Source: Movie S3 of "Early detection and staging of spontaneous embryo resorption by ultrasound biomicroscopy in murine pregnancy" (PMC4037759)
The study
The authors scan pregnant wild-type C57BL/6 mice repeatedly with ultra-high frequency ultrasound, following individual conceptuses in the living mother and comparing those they classed as undergoing spontaneous resorption (numbered R1 to R23) with normal littermates. No gene or drug is tested.

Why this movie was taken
R16 and R17, two conceptuses in one mother, were first flagged on day 9; this is the day 10 scan, next to a normal sibling. Day 5 is the day implantation sites were first seen. The mother is under isoflurane. Images are greyscale ultrasound (50 MHz setting): brighter means stronger echo, and fluid is generally dark; there is no fluorescent marker. The opening frame has three labelled panels: normal embryo, R16, R17. The film is edited; the last frame shows R17 alone with red arrows marking pericard, head and amnion. Frame interval, playback speed and scale are not given, so panel sizes should be compared with caution.

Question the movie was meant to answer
On day 10, how do the flagged conceptuses compare with a normal sibling in body, heart and surroundings?

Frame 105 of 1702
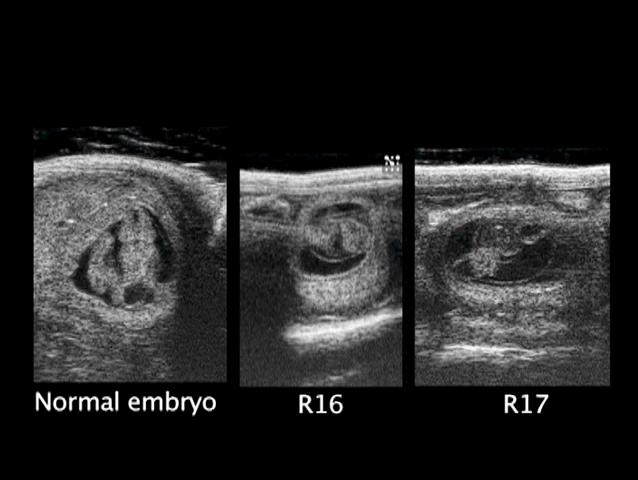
Each mouse conceptus here is an embryo inside fluid-filled membranes, embedded in maternal decidua within the uterus, beneath the mother's abdominal wall. At about this age, the embryo normally grows quickly and forms its organs. Its heart has already begun to beat, driving blood through the body and yolk sac while the chorioallantoic placenta takes shape. Embryo growth, cardiac output and exchange with the mother therefore depend on one another, and failure of one tends to drag down the rest. In resorption the embryo dies and its tissues are broken down within the uterus. The scan asks how far R16 and R17, flagged a day earlier, have departed from a sibling sharing the same mother and anaesthetic.

The normal embryo nearly fills its chamber, with substantial echogenic tissue, narrow echo-poor fluid clefts and a thick surrounding wall, probably decidua and developing placenta. R16 is a compact, rounded body above a fluid crescent, with a thin curved membrane, probably amnion or yolk sac, along its lower side. R17 occupies only part of a wide fluid space crossed by fine membranes, which suggests the embryo has lagged behind its cavity. Section plane could exaggerate these differences, and a single frame cannot show whether any heart is beating.

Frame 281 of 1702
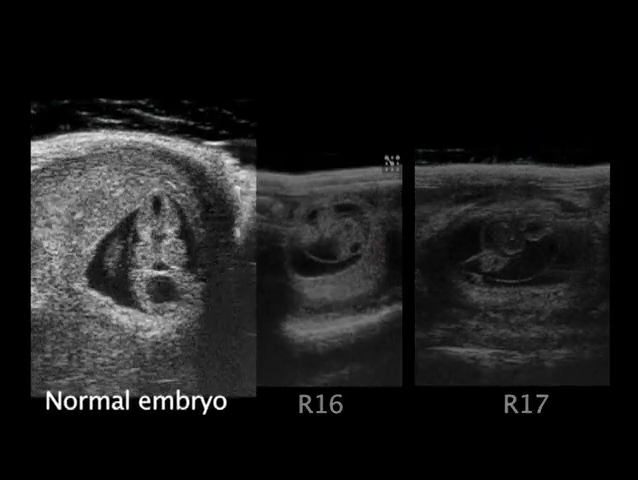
The normal sibling has built an organised, chambered body. As successive planes pass through it, two or more lobes of tissue merge and separate, then give way to a long, nearly symmetrical section with a small fluid space at one end and a larger rounded one at the other. These are probably brain ventricles or neural-tube lumen cut twice because the embryo is curled, although the larger space could be a heart chamber. The changes follow the plane, and each panel replays one short clip of about 57, 27 and 30 frames for sibling, R16 and R17, so they show neither growth nor repeated embryonic movement. Some of these planes show a broad fluid pocket beside the body, so my earlier "nearly fills its chamber" holds only for certain sections.

R16 remains compact above its fluid crescent, with small echo-poor pockets appearing within its tissue. R17 still lies in a wide fluid space, now with a fine curved membrane, probably amnion, around it. The dimming of both is editing, not tissue loss. Heartbeat cannot be judged from these widely spaced frames.

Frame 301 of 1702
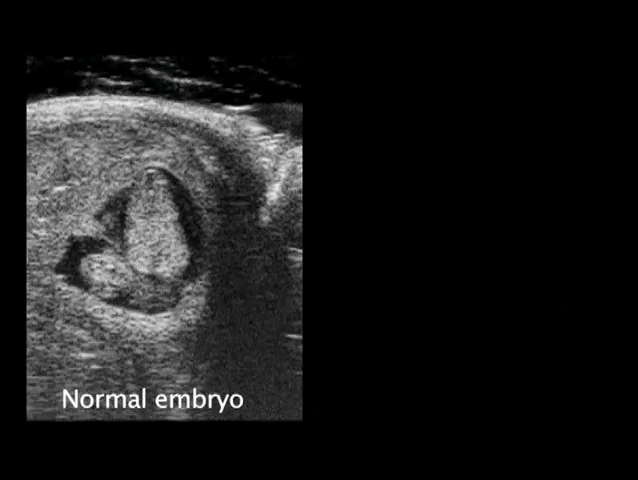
The normal sibling now shows the bulk of its body. The plane leaves the chambered section abruptly and then drifts through two solid, evenly echogenic masses: one long and tapering, the other smaller and rounded, set beside its deep end. They are probably different parts of one curled embryo, such as head and trunk or tail, cut together; which is which cannot be told here. The loss of both inner fluid spaces reflects the new plane, since a brain ventricle or heart chamber would not fill with tissue this fast.

Dark fluid outlines both masses, so the embryo lies free in its cavity over much of its surface. A small tissue projection from the wall shrinks to a slender strand, perhaps membrane or the allantoic connection to the placenta. A greyer zone beneath the larger mass could be membrane, grazed tissue or blood-filled heart; no beat is resolved. The embryo's enlargement is editorial zoom, not growth, and R16 and R17 have simply been faded out.

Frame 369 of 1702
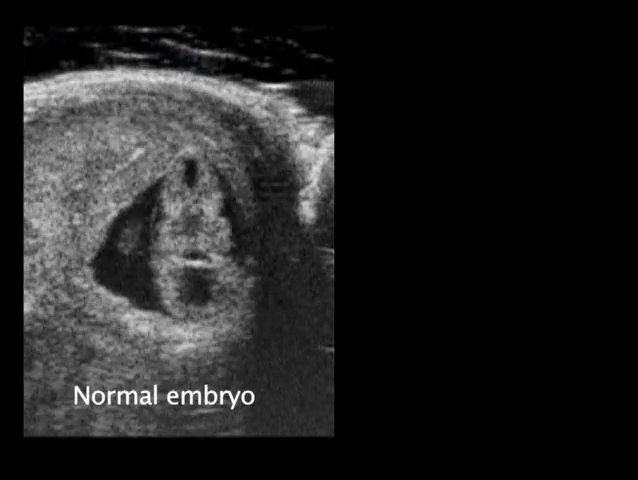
The normal sibling has a midline system of fluid spaces inside a bilaterally organised body, as expected once the neural tube has closed and its brain vesicles are expanding. The tapering mass that looked solid is probably part of the same region cut in another plane: it opens into a section with a slit at the apex, a small central space and a large rounded lumen at the deep end, turns solid, then opens again. Such reversals reflect a moving plane, not filling and emptying.

The apical slit and deep lumen are probably hindbrain and forebrain ventricles of a flexed head; the middle space could be neural lumen, gut or vessel. In other mouse embryos, from E12.5, brain ventricles appear as echo-free fluid cavities within echogenic tissue (PMC5347903). Blood should scatter sound more than ventricular fluid, so my heart-chamber alternative for the dark deep lumen now looks less likely, though not excluded. The lobe beside the body, perhaps limb bud or trunk, shrinks to a faint patch in fluid as the plane leaves it. No heartbeat can be identified.

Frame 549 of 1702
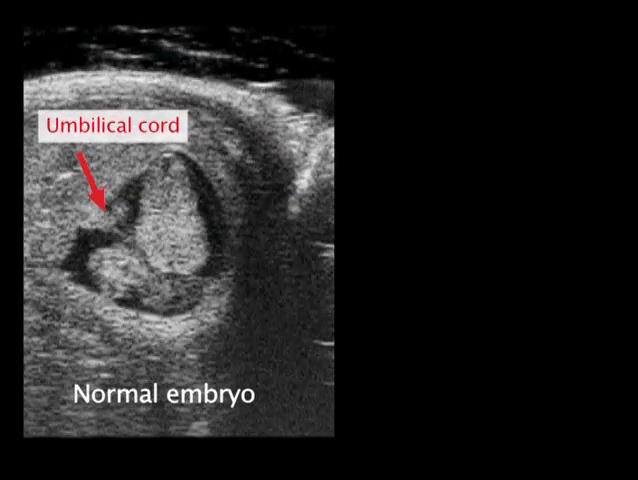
The normal sibling has built the two parts of its exchange circuit that matter most now: a heart to drive blood and an umbilical cord to carry it to the placenta. The authors place the heart along the flank of the chambered section, midway between the apical slit and the deep lumen. That section therefore probably cuts neural tube or hindbrain, then chest, then the forebrain folded against it, so my reading of it as essentially head was too narrow. The marker stays put as planes change, so the heart's borders remain uncertain and no beat is resolved.

The cord appears as tissue crossing the fluid from the thick wall toward the smaller rounded mass, then as only a stub where the plane misses its length. This supports the allantoic connection I suggested for the earlier projection, and makes the smaller mass probably caudal trunk. Its continuity shows anatomical attachment; umbilical blood flow is expected but not demonstrated.

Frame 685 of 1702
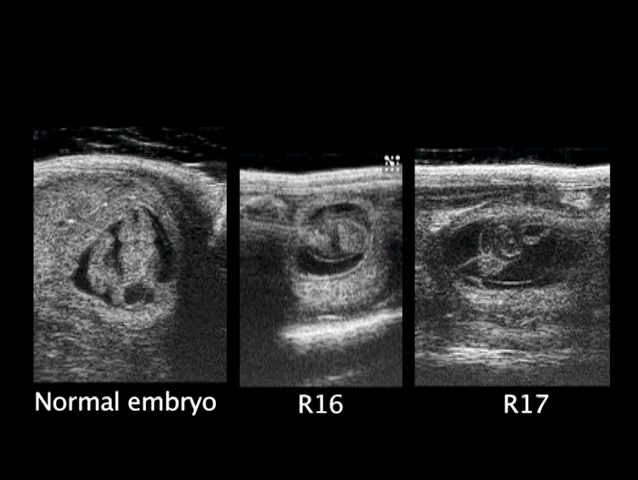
The normal sibling is served by a thick placenta on the side its cord reaches, which the authors' label now places in the wall I called probably decidua and placenta. The amnion is marked at the outer edge of the fluid around the body, so this fluid is probably amniotic, with the membrane already expanded close to the wall. The bright specks labelled calcification form a loose arc through the placental side, perhaps along the decidual-trophoblast junction; one abuts a small echo-poor spot that could be a maternal vessel. Mineral deposits would echo strongly, though vessel walls can too. Their presence beside a normal embryo means such specks alone do not signal resorption.

When R16 and R17 reappear, the same short clips are being replayed, so their unchanged form is not evidence of stability over time. R16 is again compact, with a midline cleft between two echogenic halves. R17 is a small body with ring-like structures, surrounded by broad fluid and loose membranes, consistent with growth lag. The normal section is held still during labelling, so heartbeat remains unassessed.

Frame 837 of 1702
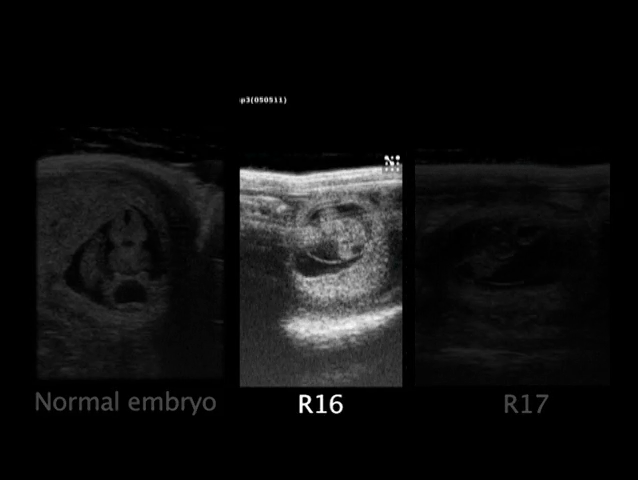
R16 holds a small embryo inside a thin membranous sac, so the "compact, rounded body" in my earlier notes was probably embryo and sac together. As the plane shifts, the midline cleft between two halves gives way to an irregular echogenic mass with echo-poor pockets at its deep edge, bounded by a curved membrane. The larger fluid crescent lies outside that membrane. The inner fluid is therefore probably amniotic and the outer probably exocoelomic or yolk-sac fluid, though which membrane this is remains uncertain. Its body plan looks less clear than the sibling's symmetrical, ventricle-bearing section, which fits delay or early disorganisation, but an oblique cut could look similar. R16's overall brightening also affects the maternal tissue, so it is not evidence of degeneration.

Before being faded out, R17 showed its rings blurring while a coarse lobe beside them broadened and a fine arc, probably amnion, enclosed wide fluid. These are plane changes, not tissue breakdown. No heartbeat can be judged in either.

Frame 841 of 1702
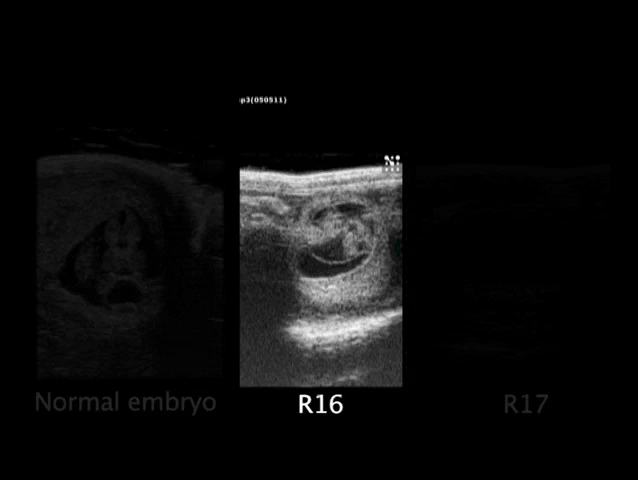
R16's embryo fills only part of its sac, and the sac holds more fluid than the previous section suggested. The broad echogenic mass thins into two parts: tissue against the wall on the mother's abdominal side, and a narrower lobe, with small echo-poor spaces, reaching down to the membrane. Fluid opens between them, and the membrane now stands out as a thin, continuous curve with a wider outer fluid pocket beneath it. So large a change over four frames, while the maternal layers stay put, fits a moving plane rather than tissue loss or fluid build-up.

Fluid on both faces of the membrane strengthens the two-compartment reading, with amnion the likeliest identity and yolk sac still possible. The lobe's spaces could be neural lumen, heart or vessels. The tissue against the wall may be body or placental attachment. My hint of disorganisation in the solid mass is weakened, since that cut probably grazed the embryo; small size for its sac remains plausible. No heartbeat can be separated from the plane shift.

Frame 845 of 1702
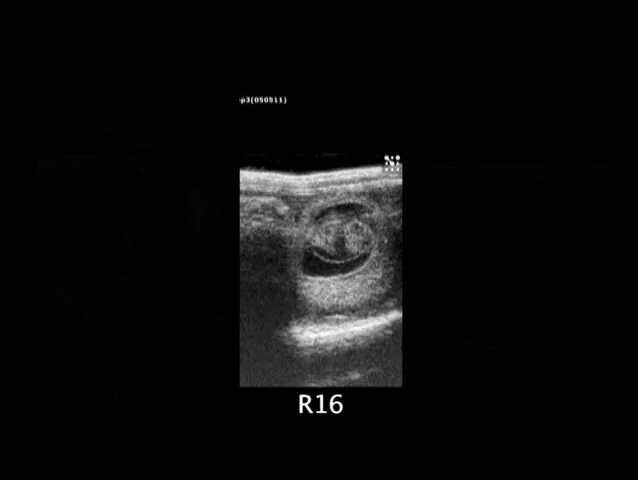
R16's embryo is a compact, curled body that nearly fills its inner sac in this section, so my "fills only part of its sac" holds only for some planes. The broad fluid space between the two tissue parts has narrowed to a cleft between two rounded lobes, one with an echogenic rim. This is the two-halved view seen earlier, reached again because the same short clip is replayed; within the clip, the few frames from open space to cleft are too quick for tissue growth or fluid drainage, so a moving plane is likelier. The lobes could be the two sides of a head around a neural lumen, or head and trunk of one curled embryo cut together.

The thin membrane still separates the body from the deeper fluid crescent, while a second crescent lies on the abdominal side. Fluid above and below fits a sac suspended in a larger cavity, although which membrane bounds the upper crescent is unclear, and direct attachment to the abdominal-side wall now looks less likely here. No heartbeat can be identified; the siblings have only been faded out.

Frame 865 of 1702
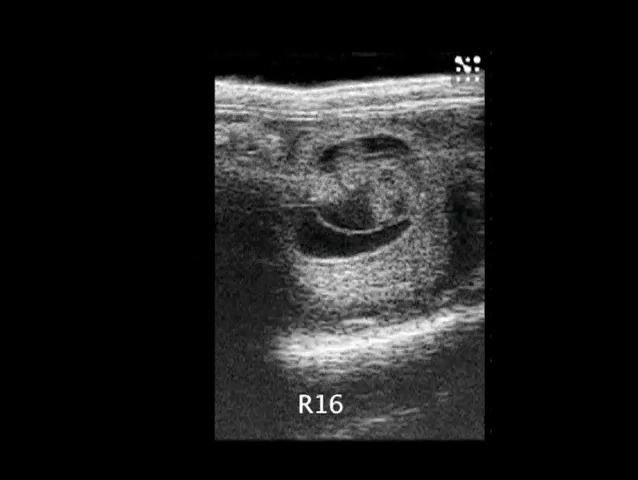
R16's embryo lies against the abdominal-side and one lateral part of its inner sac, leaving a pocket of fluid between its body and the thin membrane. The two-lobed view passes through a briefly sharp, folded outline, perhaps neuroepithelium or another curved body wall, then becomes a broader, more uniform mass with one lobe reaching down to the membrane. The membrane and outer fluid persist, so a moving plane explains this better than embryonic change; the enlargement is editorial zoom.

Tissue briefly divides the upper fluid crescent into two pockets before the crescent becomes continuous again. That bridge revives the possibility, which I downplayed last time, that R16 is attached on its abdominal side, perhaps through allantois or developing placenta. A membrane fold could look similar. The inner fluid is greyer than the outer, which could mean suspended cells or debris, but grazed tissue within the slice thickness is equally plausible, so it is not evidence of breakdown. No heartbeat can be separated from the plane shifts.

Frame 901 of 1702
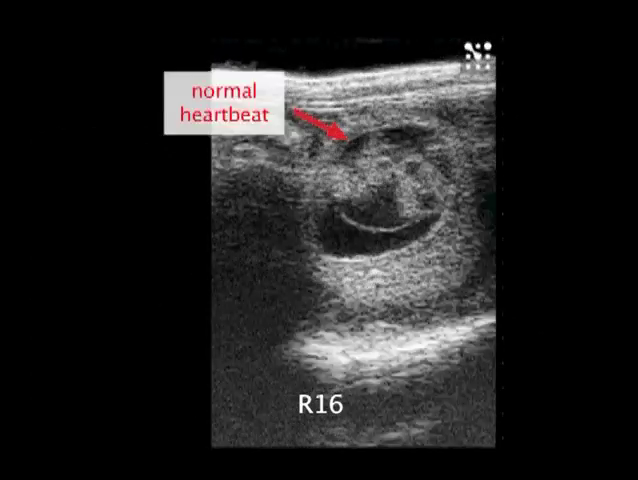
R16 is still alive on day 10: the authors label its heartbeat normal, so the embryo they flagged a day earlier retains a pumping heart. A working heart should still move blood through the embryo and yolk sac, which would place any failure before circulatory collapse, with growth or exchange perhaps suffering first. The label is the evidence here, since these frames resolve neither beat nor rate.

The arrow points to the lateral end of the abdominal-side fluid crescent, where echogenic tissue borders it. The tissue bridge I read as possible attachment splits the crescent again, then the pockets rejoin and narrow. It may therefore be heart or chest wall, and part of that crescent could be pericardial fluid, though a membrane fold or placental link remains possible. The whole conceptus slides beneath a still abdominal wall at the same time, so a shifting plane explains the splitting at least as well as beating.

The deeper lobe shows shifting rounded, echo-poor spaces, while the membrane and outer fluid persist, with no visible tissue breakdown.

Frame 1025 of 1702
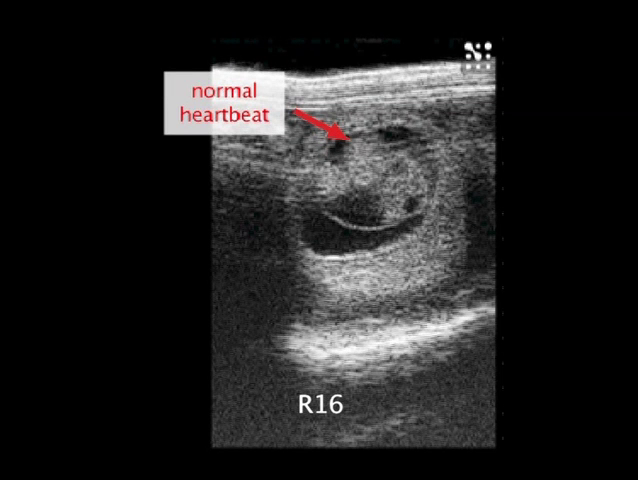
R16 keeps the same basic anatomy through this interval: a curled body in its inner sac, a taut, continuous membrane and a clear fluid crescent beneath it. That fits the authors' label of a normal heartbeat, since an embryo still perfusing itself need not yet show breakdown. However, one clip is replayed every 54 frames and then held still, so the constancy does not test for progressive change.

Within that clip, the whole conceptus makes one excursion sideways and back with the surrounding decidua and deeper maternal tissue, while the abdominal wall stays fixed. R16's section changes with it: the abdominal-side fluid pockets separate and nearly rejoin, and a small echo-poor space in the deeper lobe, perhaps neural lumen or a vessel, comes and goes. The way back repeats the outward sections closely but not exactly, so this reversal is real and not added by the replay. Uterus sliding under fixed skin suits the mother's breathing or gut movement better than a swept probe. Because the movement carries maternal tissue too, it cannot be read as R16's heartbeat, which these samples do not resolve.

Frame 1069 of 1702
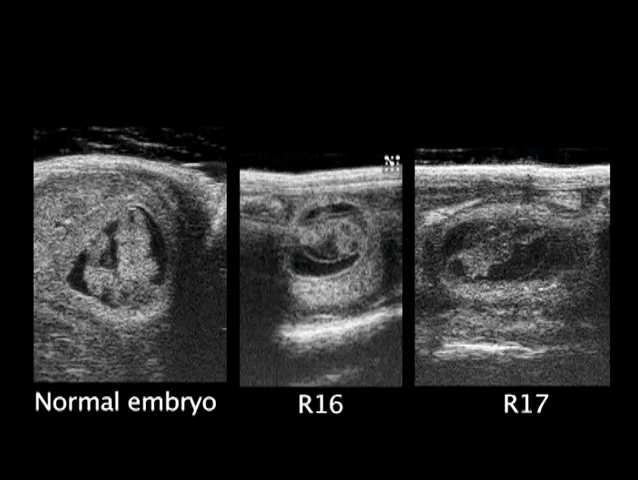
The three siblings show different relations between embryo and cavity, suggesting that growth has suffered unequally under one shared maternal circulation. The normal embryo's large, branched body leaves only narrow fluid spaces within a thick wall. R16 keeps a compact, curled body with small echo-poor spaces above a smooth membrane, consistent with an embryo still sustained by the heartbeat the authors report. Its section was held still under the label, so this stretch adds no evidence about beating.

R16's abdominal-side fluid is again one long crescent following the sac's curve. That suits an extraembryonic cavity, though the authors' heart arrow met its lateral end, so pericardial fluid there remains possible.

R17 is a coarse, ragged tissue mass at one end of a wide fluid space, without the earlier rings or a clear enclosing amnion. This is another plane of the same short clip that earlier showed both, so it is probably a grazing cut through embryo and folded membranes and gives no evidence of tissue disorganisation. The abrupt return of three panels is an edit, so R17 was not seen deteriorating.

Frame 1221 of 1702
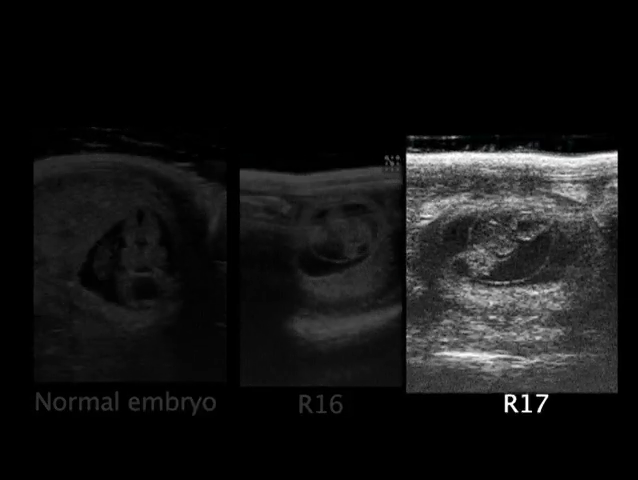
R17 still has a recognisable embryo in its own membranous sac, which supports reading the ragged mass as a grazing cut. As the plane moves, the mass resolves into a cluster of thin-walled, ring-like spaces on the abdominal side, joined to a coarser lobe that reaches the sac's lateral edge. A fine, smooth arc, probably amnion, curves around them and holds a broad dark fluid pocket, with more fluid at the sides outside it. In the sharpest planes two units separate: a larger rounded chamber with echoes inside, and a smaller cup around a dark space. They could be brain vesicles, or a heart within a fluid-widened pericardium beside a small head.

A small body in a roomy, intact sac fits embryonic growth lagging behind its membranes. The rings blur and re-form in step with a clip that restarts every 30 frames, and the sibling's ventricles and R16's compact body also return by replay, so none of this adds a change over time. R17's enlargement is editorial, and its heartbeat cannot be judged from these samples.

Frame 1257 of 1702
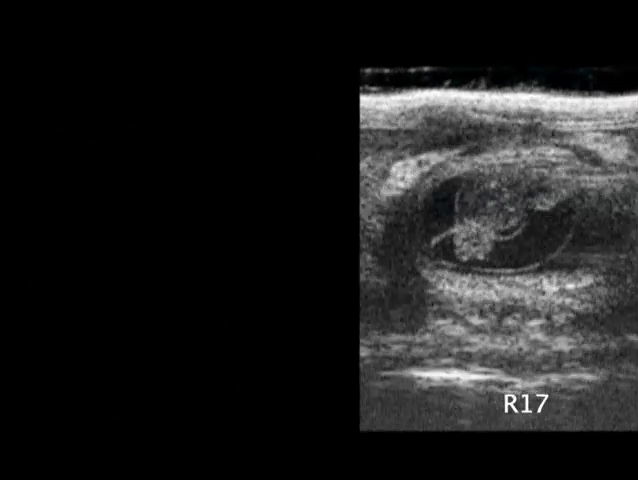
R17's embryo is made of distinct parts suspended in fluid, which argues further against wholesale tissue breakdown. The coarse lobe I described as reaching the sac's edge is, in these planes, a compact, strongly echogenic nodule joined to that edge only by a slender strand. The strand could be an amnion fold or a connecting stalk, and the nodule folded trunk or head.

On the abdominal side, a rounded body sharpens, blurs and sharpens again, with a smaller bright-rimmed lobe beside it. A very thin curved wall stands off its lateral side. That would suit a heart inside a fluid-widened pericardium, as can accompany circulatory failure, but a thin-walled brain vesicle remains possible.

Nearby maternal tissue changes shape along with the larger of these changes, so a plane shifted by maternal movement is likelier than a heartbeat. One 30-frame clip is being replayed, so the recurrence itself is no sign of a rhythm. The presumed amnion stays smooth and its fluid pocket broad throughout the sharper planes, still consistent with a lagging embryo in an intact sac.

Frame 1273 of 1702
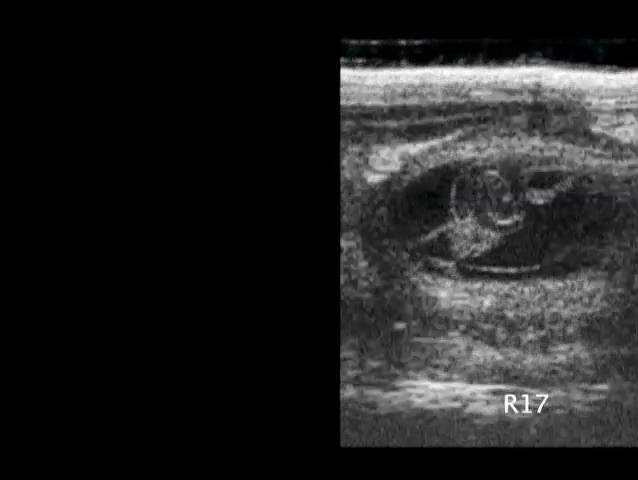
R17's embryo still has separable parts, and the rounded body now looks like a thin-walled chamber with folded structures inside rather than solid tissue. Its inner echoes appear as a small ring, blur as the coarse nodule broadens toward the sac's edge, then sharpen into folds inside a fine wall, with a bright crescent at the deep end. A looped heart within a fluid-widened pericardium would fit, and such widening could accompany failing circulation. However, the contents are grey rather than fluid-dark, so a thin-walled brain vesicle remains possible.

The smaller lobe I placed beside it becomes a curved shelf beneath a separate fluid pocket, so it may be a membrane fold or connecting tissue rather than a solid body part. The presumed amnion's lateral portion fades while its deep portion stays sharp; overlying maternal layers change too, so a shifted plane is likelier than rupture. The inner changes cannot be read as beating.

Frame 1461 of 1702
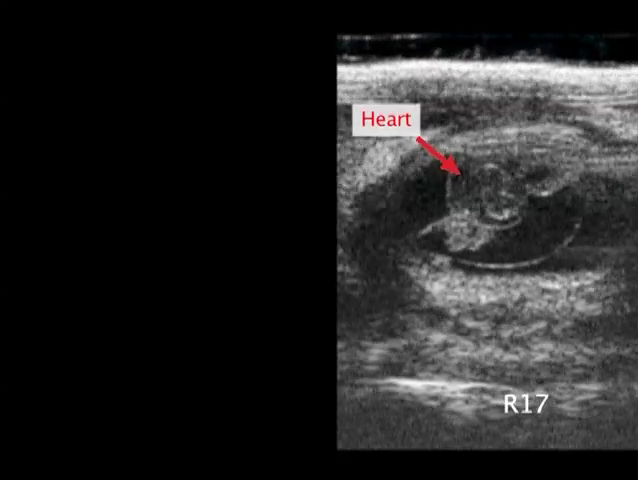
R17 has formed a heart, and the authors now place it at the thin-walled chamber, which makes my brain-vesicle alternative less likely. The arrow meets the fine lateral wall rather than the folded core, so the heart's exact borders remain unmarked. The core is probably looped heart tube and the wall pericardium. In the steadier planes a second fine arc lies just beneath the bright crescent at the core's deep end, with a thin dark gap between them, as expected if a separate membrane wraps the heart. The space between wall and core would then be pericardial fluid, and its width could reflect failing circulation, though this is a guess.

The clip restarts every 30 frames, so its repetition is not a rhythm. The largest blurring comes with shifts of the maternal layers. In the quieter stretch, the gap between core and outer arc still changes while the overlying layers barely move; that could be a beat or a small plane shift, and the samples cannot tell which. R16's label reported a normal heartbeat, whereas this one only names the organ and leaves R17's heart function open.

The presumed amnion's lateral arc is present in the steadier planes, so its fading looks like a plane effect rather than rupture. The coarse nodule and its strand show no visible breakdown.

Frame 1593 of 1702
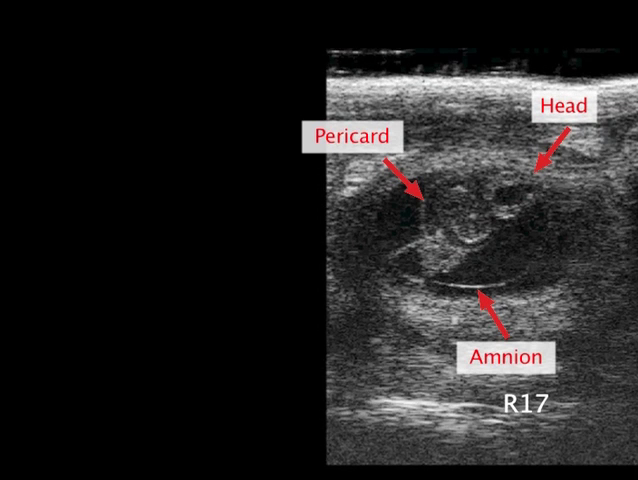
R17 has a head, a heart in its pericardium and an amnion, so its basic body plan formed before growth fell behind. The authors now mark the fine lateral wall as pericardium, supporting that reading, and the head at the small echo-poor pocket above the curved shelf. I was therefore wrong to suggest that the shelf was a membrane fold: it is probably head wall, with the pocket a brain vesicle. In the labelled section the pericardial chamber is about one and a half times as wide as the head. In one mouse mutant with malfunctioning hearts, about half the growth-retarded embryos had pericardial edema at E9.5, and contractions were still seen in several mutants (PMC4549247); a large sac in R17 would therefore fit poor circulation without proving that its heart has stopped.

The deep arc is now labelled amnion. Before the labels, a separate sweep crosses a round cavity in which a fine arc encloses the compact embryo, with fluid on both faces, so the outer fluid is probably exocoelomic or yolk-sac fluid. The sweep then runs to an embryo-free pocket near the conceptus's edge and back through the body, so the embryo's disappearance is the plane leaving it, not shrinkage or loss. The labelled section is held still, and no heartbeat can be judged.

